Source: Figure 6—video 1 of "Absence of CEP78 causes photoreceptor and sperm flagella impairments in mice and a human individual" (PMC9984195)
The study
The authors study CEP78, a centriole protein, in the retina and in sperm, using Cep78 knockout mice, cultured cells and samples from one man. He carries the homozygous CEP78 c.1629–2A>G mutation and had earlier been diagnosed with cone-rod dystrophy and hearing loss.

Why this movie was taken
It belongs to the semen examination of this man. Ejaculated semen was collected after 7 days of abstinence, left to liquefy at 37°C for 30 min, and measured by computer-assisted sperm analysis (BEION S3-3 system). The movie is a single greyscale panel with no fluorescent marker, no colour code and no labels. The exact optics, magnification, frame interval and scale are not given, and no clock or scale bar is visible in the first and last frames. There is no control panel in this file. The paper does not identify the individual objects in the field other than calling this a sperm motility video.

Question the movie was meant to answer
How do the sperm of this man move, if at all?

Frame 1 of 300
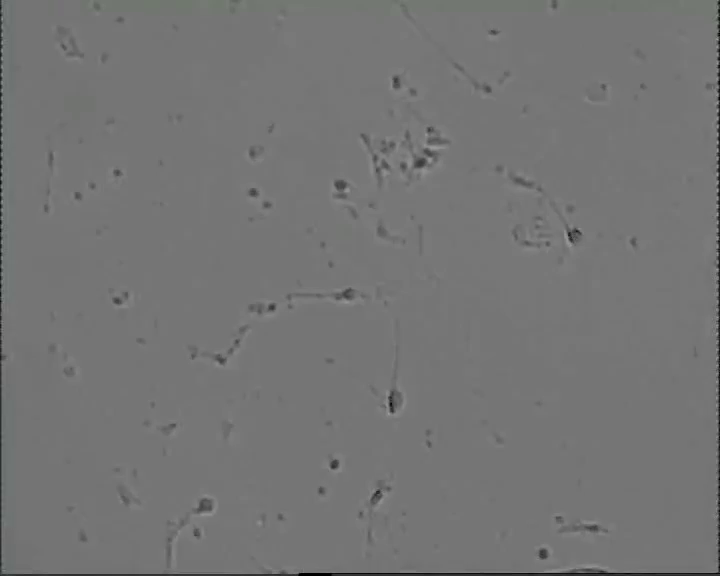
Liquefied semen from the man with the CEP78 mutation holds a sparse mix of sperm, round bodies and particulate debris, unstained and visible only by their optical contrast. A normal human sperm carries its condensed nucleus in an oval head, joined through a centriole-containing neck to a mitochondria-wrapped midpiece and a long flagellum. Inside the flagellum, dynein motors slide the microtubule doublets of the 9+2 axoneme, and bending waves travel toward the tip and push the cell head first. In the developing spermatid, a centriole templates that axoneme, so a defective centriole protein such as CEP78 could plausibly compromise the tail before the sperm is ever released. The movie asks whether these flagella beat, and whether any beating moves the cell.

At this moment only a handful of objects are recognisable as sperm. One near the centre has a head with a thin, nearly straight tail; another, just above it, trails a thicker, apparently short tail, and a third has a bent one. Short or irregular tails may be malformed, but a flagellum leaving the focal plane would look the same. Many small round bodies and a clump of material could be residual cytoplasm, germ cells or debris. A single frame shows shape, so motility remains open.

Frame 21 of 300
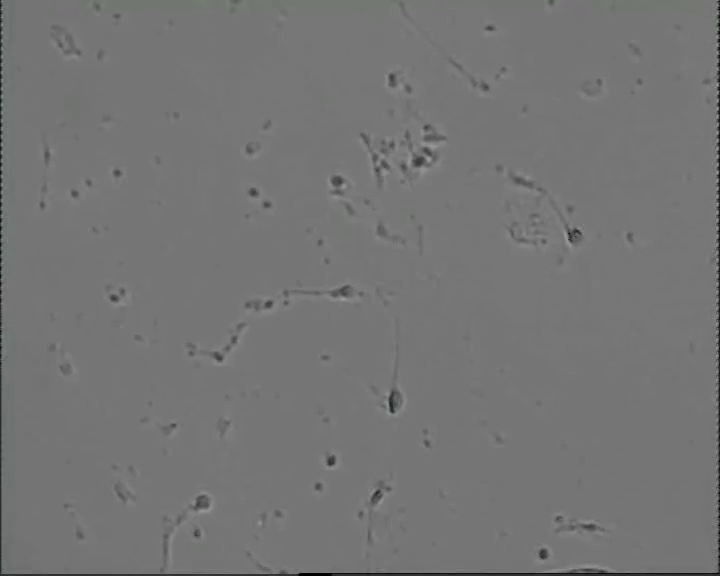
No flagellum is visibly driving a cell over this interval; what little movement there is looks like passive transport by the fluid. Round bodies, debris and some sperm shift slightly and steadily in the same direction, including the short-tailed sperm above the centre and the round-headed one with a bent tail near the lower edge. Both keep their tail shape as they go. Swimming cells would take independent headings, roughly head first, with the tail changing shape.

The central long-tailed sperm and the one beside the large granular body hold their place while neighbouring particles drift past, so they are probably stuck to the glass. Adhesion alone would not silence a flagellum: a tethered sperm with active dynein usually still lashes its tail, and these tails keep the same curve. That fits an axoneme that cannot bend or lacks power, or dead cells; this view cannot separate them. With the frame interval unknown, rare twitches remain possible.

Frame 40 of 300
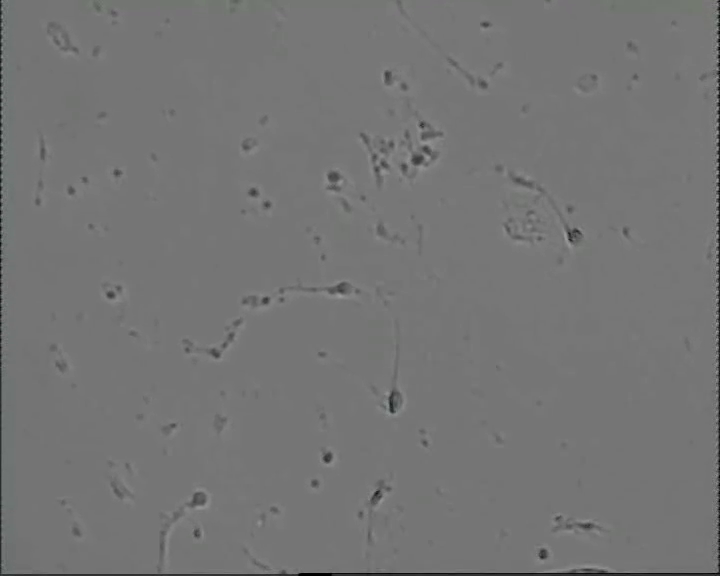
Fluid still does the carrying, and no sperm shows a beat that propels it. The short-tailed sperm above the centre drifts obliquely, its tail leading and the cell slipping nearly as far sideways as lengthwise, unlike the head-first travel an ordinary flagellar wave produces. The round-headed sperm near the lower edge points another way, yet moves by about the same amount in the same direction as that cell and the surrounding round bodies. Shared motion regardless of head orientation argues strongly against self-propulsion.

The central sperm and the one by the granular body remain fixed, with no visible change in tail curve. The granular body itself drifts past its neighbouring sperm as far as any loose body does, so the two are probably not attached. The same flow passes these fixed cells without their flagella responding visibly. Inactive dynein, a misbuilt axoneme, lack of ATP or cell death all remain possible. The beaded material trailing beyond the short tail keeps its spacing as it drifts; it could be residual cytoplasm or debris, and whether it joins the tail is unclear.

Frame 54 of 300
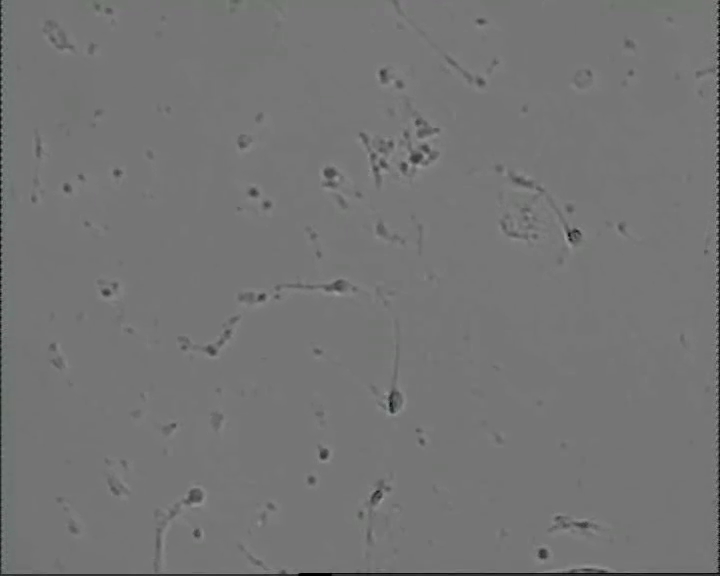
The suspended cells are still being carried passively, and no flagellum shows a beat. The short-tailed sperm, the beaded material beyond it and the round-headed sperm all drift faster per frame than before, and the loose round bodies quicken with them by nearly half. A propulsive stroke would speed one cell; a shared quickening comes from the fluid. Debris is split: one strand of the large clump and a few round bodies hold almost still, the clump's dark core creeps, and its upper part travels with the flow, so attachment to the glass, rather than cell type, probably decides what moves.

The sperm near the upper edge adds a useful case. Its head moves about two-thirds as far as the loose cells, sliding roughly along its own axis with the tail leading, while the small projection beside the head moves slightly further than they do. The tail follows at almost the same angle, without swinging from side to side as an active flagellum would. Drag from the glass or slower fluid could hold this cell back. The central sperm and the one beside the granular body remain still, which strengthens the case for immotility without revealing whether structure, energy or viability is at fault.

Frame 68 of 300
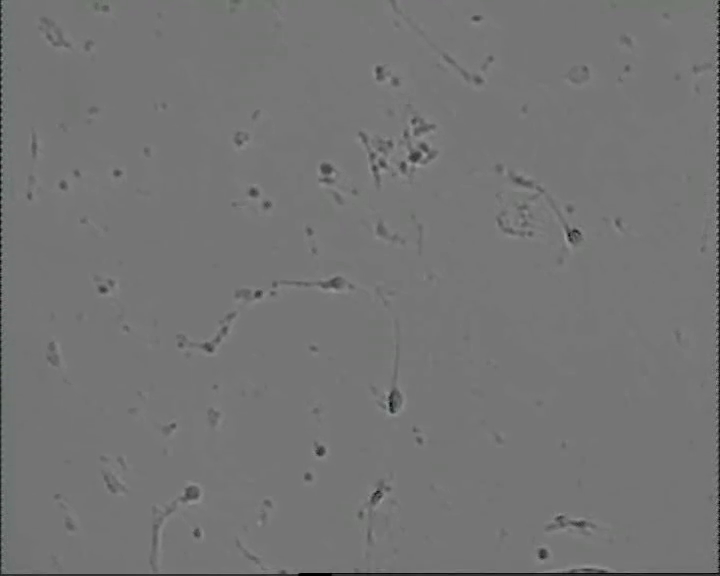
The system remains passive: fluid carries whatever is loose, and no flagellum shows a bending wave. A beating tail would be caught at different phases of its wave across these frames, yet the central sperm and the one beside the granular body keep the same curve throughout. A probable sperm near the lower edge, with a small irregular head and thin tail, also stays fixed and unbending, adding a third apparently anchored cell.

The short-tailed sperm still travels obliquely with its tail leading, at much the same pace as the round-headed sperm and nearby round bodies, and the quickened drift is largely kept up. The sperm near the upper edge again slides along its own axis without swinging, its head covering about seven-tenths of the loose cells' distance, so it is slowed rather than held.

Immotility therefore shows in both anchored and drifting cells, so sticking to the glass cannot explain it. An axonemal defect fits the CEP78 mutation, but energy failure or cell death would look the same here.

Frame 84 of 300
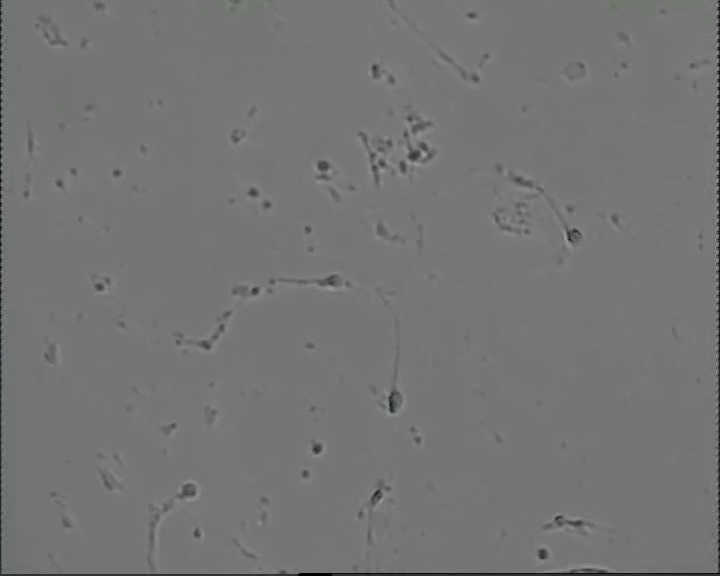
The fluid still supplies the movement, and no flagellum bends on its own. The short-tailed sperm, its beaded companion material and the round-headed sperm creep on together by nearly equal small steps, tails unchanged in shape. The drift per frame has begun to ease in all of them and in the round bodies alike, which again points to the fluid. The central sperm, the one beside the granular body and the probable sperm near the lower edge stay fixed, with the same tail curves.

The sperm near the upper edge comes closer to keeping pace: its head now covers about four-fifths of the distance of the freely drifting cells, with its tail following rather than pivoting around it. Whatever slows it has probably weakened a little, because a swimming cell would show a travelling wave along the tail.

The short-tailed sperm is also moving away from the distal tail of the central sperm without visibly tugging it, so the two are probably not joined. Persistent stillness makes a brief pause between beats less likely, but does not distinguish an axonemal defect from energy failure or death.

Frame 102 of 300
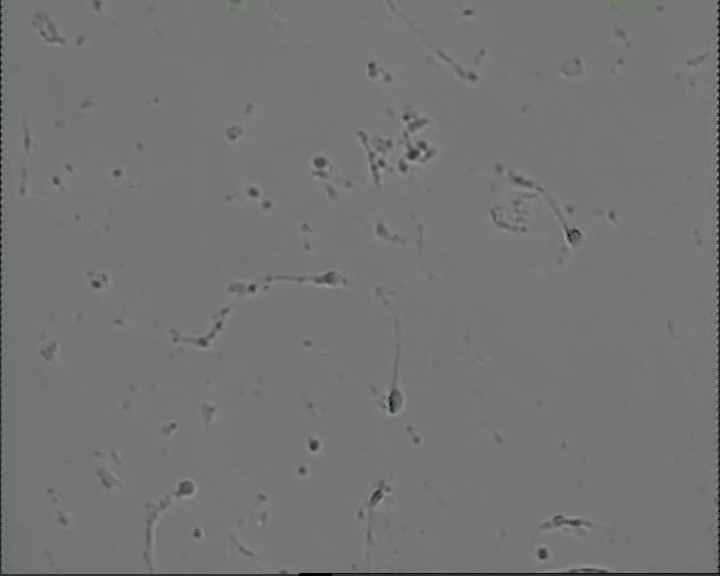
The sperm are still carried passively, and no flagellum shows a bending wave. The short-tailed sperm, its beaded companion material and the round-headed sperm creep on by small steps, close to those of nearby round bodies, with tails unchanged. A slender object at the far left, probably a sperm, adds another orientation: it is carried partly sideways across its long axis without bending, as flow would do, whereas a beating tail pushes mainly along that axis.

The sperm near the upper edge falls behind again: its head moves only about half to three-quarters as far as freely drifting bodies, while the projection beside it keeps full pace. Drag from the glass, or slower fluid around the head, would explain the difference; neither needs flagellar work.

The central sperm and the one beside the granular body stay fixed and unbent, while that granular body drifts on past its neighbour nearly as fast as the other loose bodies. Immotility therefore persists, with structural, energetic and viability causes still unresolved.

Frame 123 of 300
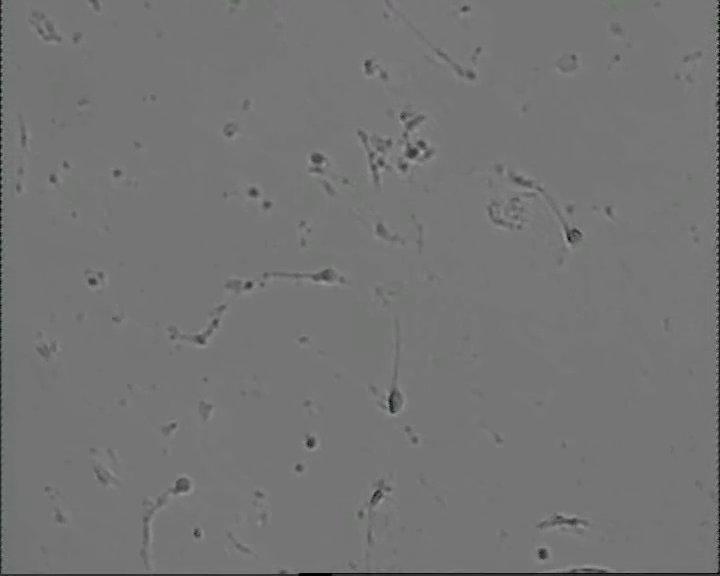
The flagella still produce no visible bending, and the fluid remains the only evident source of transport. The short-tailed sperm, the round-headed sperm and the probable sperm at the far left advance by similar small steps despite their different head orientations, with no surge that would suggest an intermittent stroke. The central sperm and the one beside the granular body remain fixed with unchanged tail curves. The sperm near the upper edge still lags the loose bodies at its head while its side projection nearly keeps pace, which again suggests a partial hold on the glass.

The beaded material beyond the short tail keeps both its kink and its spacing from the cell. That could mean a faint, irregular tail links them, but unconnected bodies nearby drift equally far, so shared motion cannot show a connection. The granular body slips further past its fixed neighbour and looks rounder, probably because it is rolling or shifting in focus. The cause of immotility remains unresolved.

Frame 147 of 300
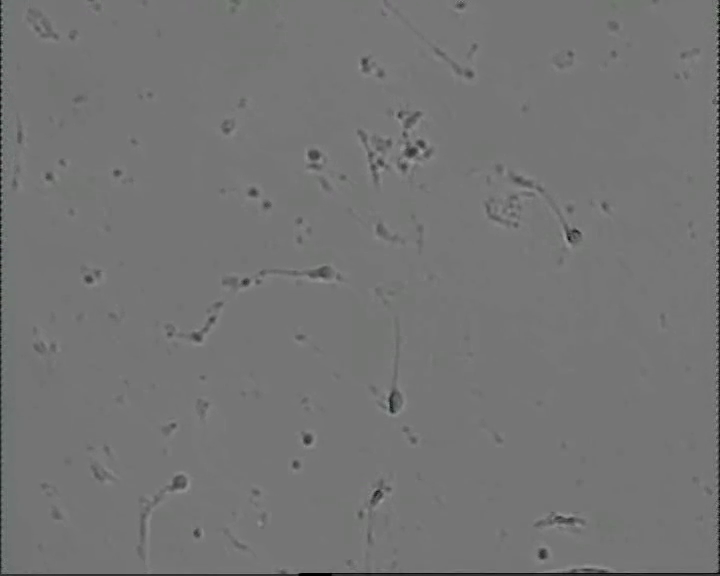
No flagellum begins to beat here, and the fluid carries the loose cells on. The short-tailed sperm, its beaded companion material and the round-headed sperm move by almost the same small, steady step, each keeping its tail shape. The sperm near the upper edge still lags at its head while its side projection keeps pace with the loose bodies.

The central sperm's tail is informative in another way: the flow passes it, yet it neither leans downstream nor bends, and the faint loop near its tip also stays put. Its tail is therefore probably stuck to the glass along much of its length, not just at the head, which makes its stillness weaker evidence for a silent axoneme than I implied earlier. The drifting sperm carry more weight, since their tails appear free to bend and still do not. They show immotility, but not whether structure, energy or viability has failed.

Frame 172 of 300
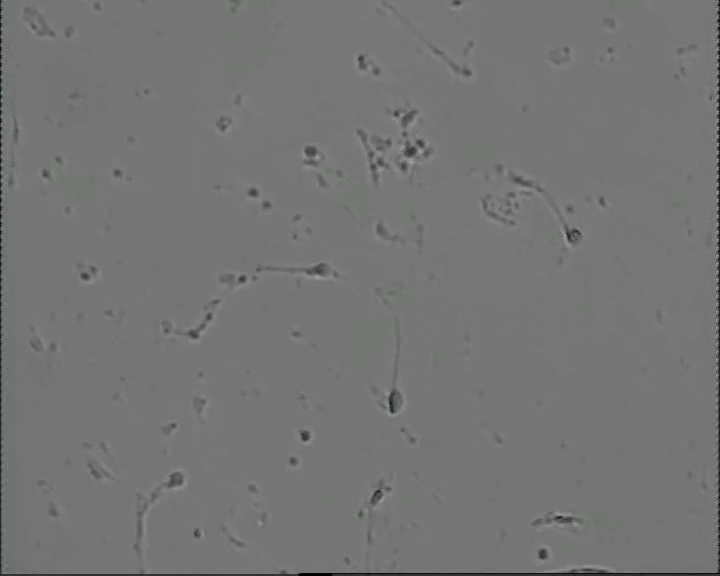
The loose sperm are still carried as rigid bodies, with no sign of dynein-driven sliding bending their flagella. In the round-headed sperm, the head and the irregular, bent tail advance together by well under one head length, matching the short-tailed sperm, its beaded companion material and nearby free round bodies. If these frames span about a second, which is a guess, a progressively motile human sperm would typically cover several head lengths.

The round-headed sperm's lumpy tail keeps its outline and bend throughout, so those features probably belong to the cell rather than to a passing phase of a beat. Residual cytoplasm, a misassembled flagellum or adhering debris could each produce them. In other men, short, bent or irregular tails often accompany axonemal defects, but this view cannot show the axoneme.

The central sperm and the one beside the granular body stay fixed, and the upper-edge sperm still lags the flow at its head.

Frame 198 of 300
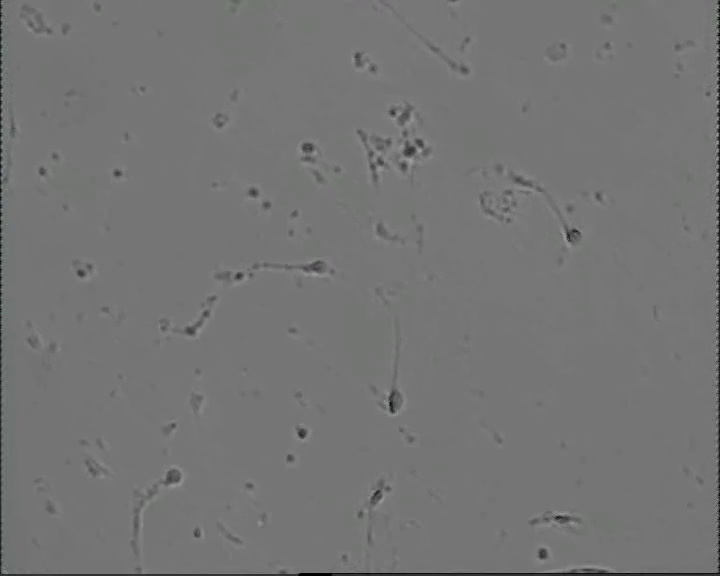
The loose sperm are still carried by the fluid, and no flagellum shows a travelling bend. The short-tailed sperm, still moving obliquely with its tail leading, and the round-headed sperm shift by similar small steps alongside the round bodies, with their tails unchanged in shape. The central sperm and the one beside the granular body stay fixed while that granular body slips on past its neighbour.

At the upper-edge sperm, the small side projection has moved further than the head and the gap between them now looks wider. The projection is therefore probably separate debris drifting past, not part of the cell as I assumed, so its motion says little about how this sperm is held. The head's own lag behind the loose bodies still suggests drag from the glass.

Immotility persists across the recognisable sperm. A vitality test would help separate dead cells from living ones with a faulty axoneme or too little ATP; motion alone cannot.

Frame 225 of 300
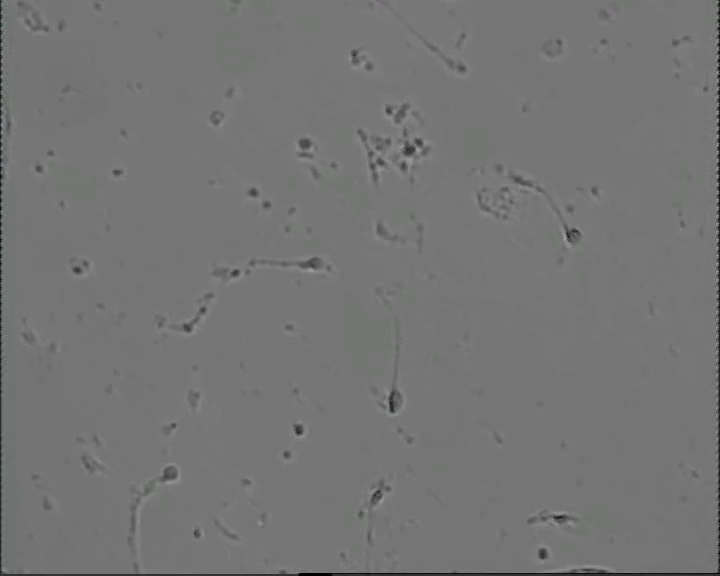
The fluid still does all the visible carrying, and no flagellum shows a bending wave. The short-tailed and round-headed sperm drift by nearly equal small steps with unchanged tails, while the central sperm and the one beside the granular body stay fixed. A small tapered body between the two drifting sperm has a faint line behind it. It may be another sperm, and it too drifts without visible lashing.

Loose objects share a direction but not a speed: the fragment beside the upper-edge sperm moves clearly further than the drifting sperm, and that sperm's head moves least. Flow over a surface is slower near the glass, so these differences probably reflect depth as well as sticking. The upper-edge sperm's lag therefore need not mean a tether, as I had suggested. None of these speed differences points to flagellar work, and the cause of immotility remains open.

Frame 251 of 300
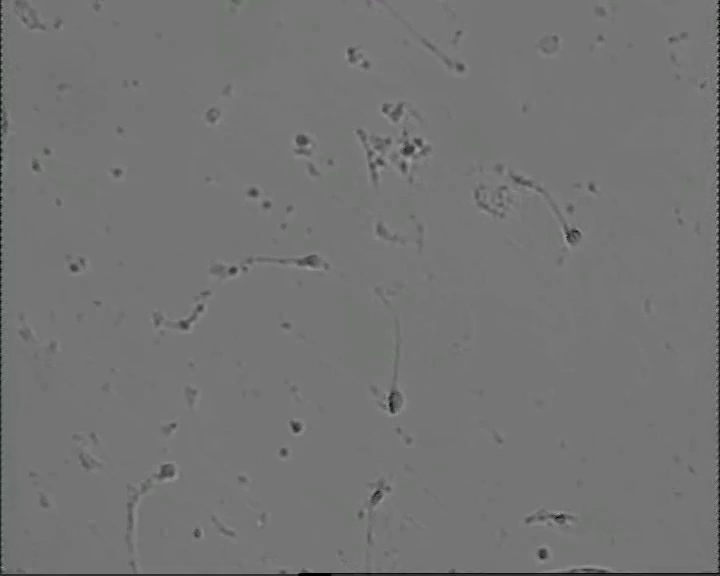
The sperm still have no visible engine, and the fluid carries the loose ones. The short-tailed sperm, still drifting obliquely with its tail leading, and the round-headed sperm shift by nearly the same small step as the tapered body between them and nearby round bodies. The heads add a clue: a swimming human sperm usually rolls about its long axis or swings its head from side to side, yet the short-tailed sperm's elongated head keeps its outline and heading. No weak, non-progressive beating is evident either, although a very small tremor could be missed at this resolution.

The central sperm and the one beside the granular body stay fixed and unbent as that granular body slips past. The upper part of the large clump drifts on almost as far as the loose cells, while the dark core below it barely creeps and the strand on its other side holds; the clump is probably several separate pieces held to different degrees. The cause of the immotility remains open.

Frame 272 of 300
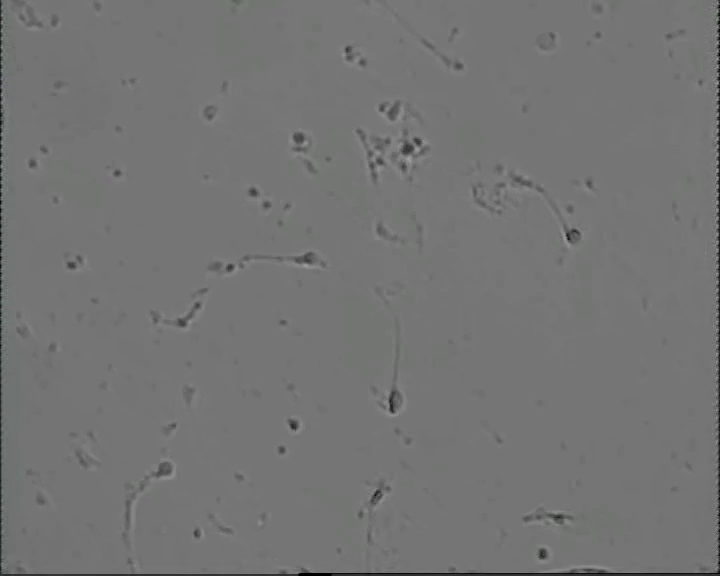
The loose sperm are still carried by the fluid, with no dynein-driven bend appearing in any flagellum. The short-tailed sperm, its beaded companion material and the round-headed sperm advance by nearly the same small step as nearby round bodies, each keeping its shape.

The upper-edge sperm still lags, its head covering only about three-fifths of the distance of these cells, as drag from the glass or slower fluid would make it. It moves roughly along its own axis with the tail leading; the short-tailed sperm slips obliquely, nearly as much sideways as tail-on, and the round-headed sperm travels in the same direction with its head partly forward. Flow explains all three headings without any flagellar work.

The central sperm, the one beside the granular body and the probable sperm near the lower edge remain fixed and unbent. Immotility persists, and its structural, energetic or viability cause stays unresolved.

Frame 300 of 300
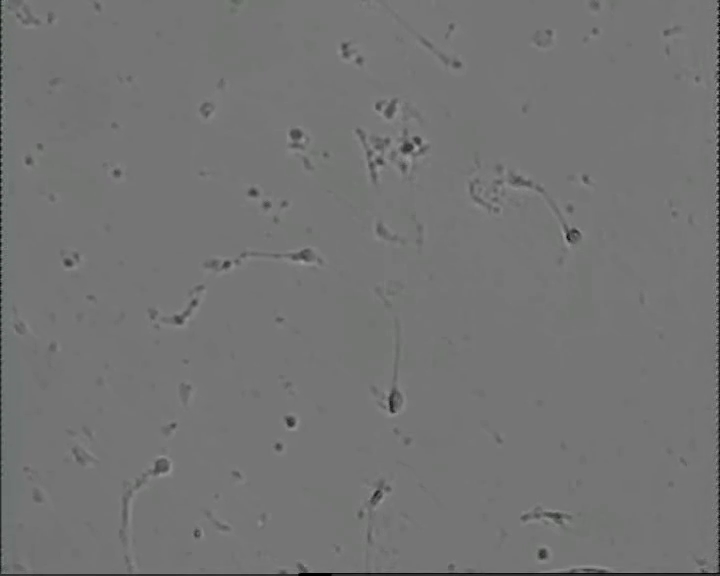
The flagella stay silent to the end of the movie, and the loose sperm leave this interval as they entered it, carried by fluid. The short-tailed sperm, its beaded companion material and the round-headed sperm take another small, nearly equal step, with head outlines and tail bends unchanged, while the central sperm and the one beside the granular body hold still as that body slips on past its neighbour. The upper-edge sperm's head again moves only a little over half as far as these drifting cells; glass contact or slower fluid near it still fits.

Across the movie, no recognisable sperm swims or visibly twitches in place. The drifting, apparently free tails are the best evidence for immotility. A CEP78-related flagellar defect is plausible, and the irregular tails fit it, but one field without a control cannot separate a faulty axoneme from low ATP or cell death. Electron microscopy of the axoneme and a vitality stain would help.

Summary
In a healthy sperm, axonemal dyneins slide the microtubule doublets against one another, and the resulting travelling bend drives the cell head first. No recognisable sperm shows that bend between frame 1 and frame 300. No clock is shown, but regularly repeated frames suggest a 25-per-second recording stored at 30, so the movie probably lasts about 10 seconds if it plays in real time. The loose sperm are carried by fluid. The short-tailed sperm slips obliquely with its tail leading and the round-headed one moves partly head forward, yet they cover nearly equal distances, about two to three head lengths, beside drifting round bodies. The drift is not steady: per frame it quickens by more than half up to frames 40 to 54, then slows, and from about frame 120 runs at roughly half that peak. Sperm and round bodies quicken and slow together, as a shared flow would make them, assuming nearly even frame spacing. The central sperm, the one beside the granular body and a probable one near the lower edge stay fixed and unbent, while the upper-edge sperm covers about two-thirds of the loose cells' distance. Glass contact or slower fluid could explain these differences.

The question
The sperm visible here do not swim: they either stay in place or drift. The movie answers clearly for this field, and only partly for the man, because it shows few sperm and has no human control. The best evidence is the short-tailed and round-headed sperm, which keep their tail shapes throughout while quickening and slowing with debris. The central sperm is weaker evidence, since its tail may be stuck to the glass. The study's mouse movies show the contrast: Cep78+/− sperm lash and change position, whereas the objects in the Cep78−/− field stay almost still. That supports a link with CEP78 but comes from another species and system. Very small or rare twitches could be missed. The movie cannot show whether axonemal defects, low ATP or death stopped the flagella, or whether the CEP78 mutation caused it.

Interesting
1. Sperm heads differ: one is round, one elongated, and a probable one small and irregular. Spermatid head shaping, which uses the microtubule manchette, may have failed along with tail assembly. Confidence is low, because orientation and focus alter outlines. Stained morphology with acrosome and tubulin labelling, against controls, would test it.

2. The short-tailed sperm is followed by beaded, kinked material that keeps its arrangement from frame 1 to 300. It could be a faint, misassembled flagellum with retained cytoplasm, or separate debris sharing the flow. Confidence in a connection is low. Membrane and acetylated-tubulin staining, or electron microscopy, would show whether an axoneme runs through it; gentle changes of flow direction would test attachment.

3. Round bodies outnumber recognisable sperm, and the granular body changes outline as it slips past its neighbour. Some may be shed germ cells, leukocytes or residual cytoplasm, which could point to incomplete spermiogenesis. I am confident of their abundance, not of their identity. DNA, germ-cell and CD45 staining would separate these options.

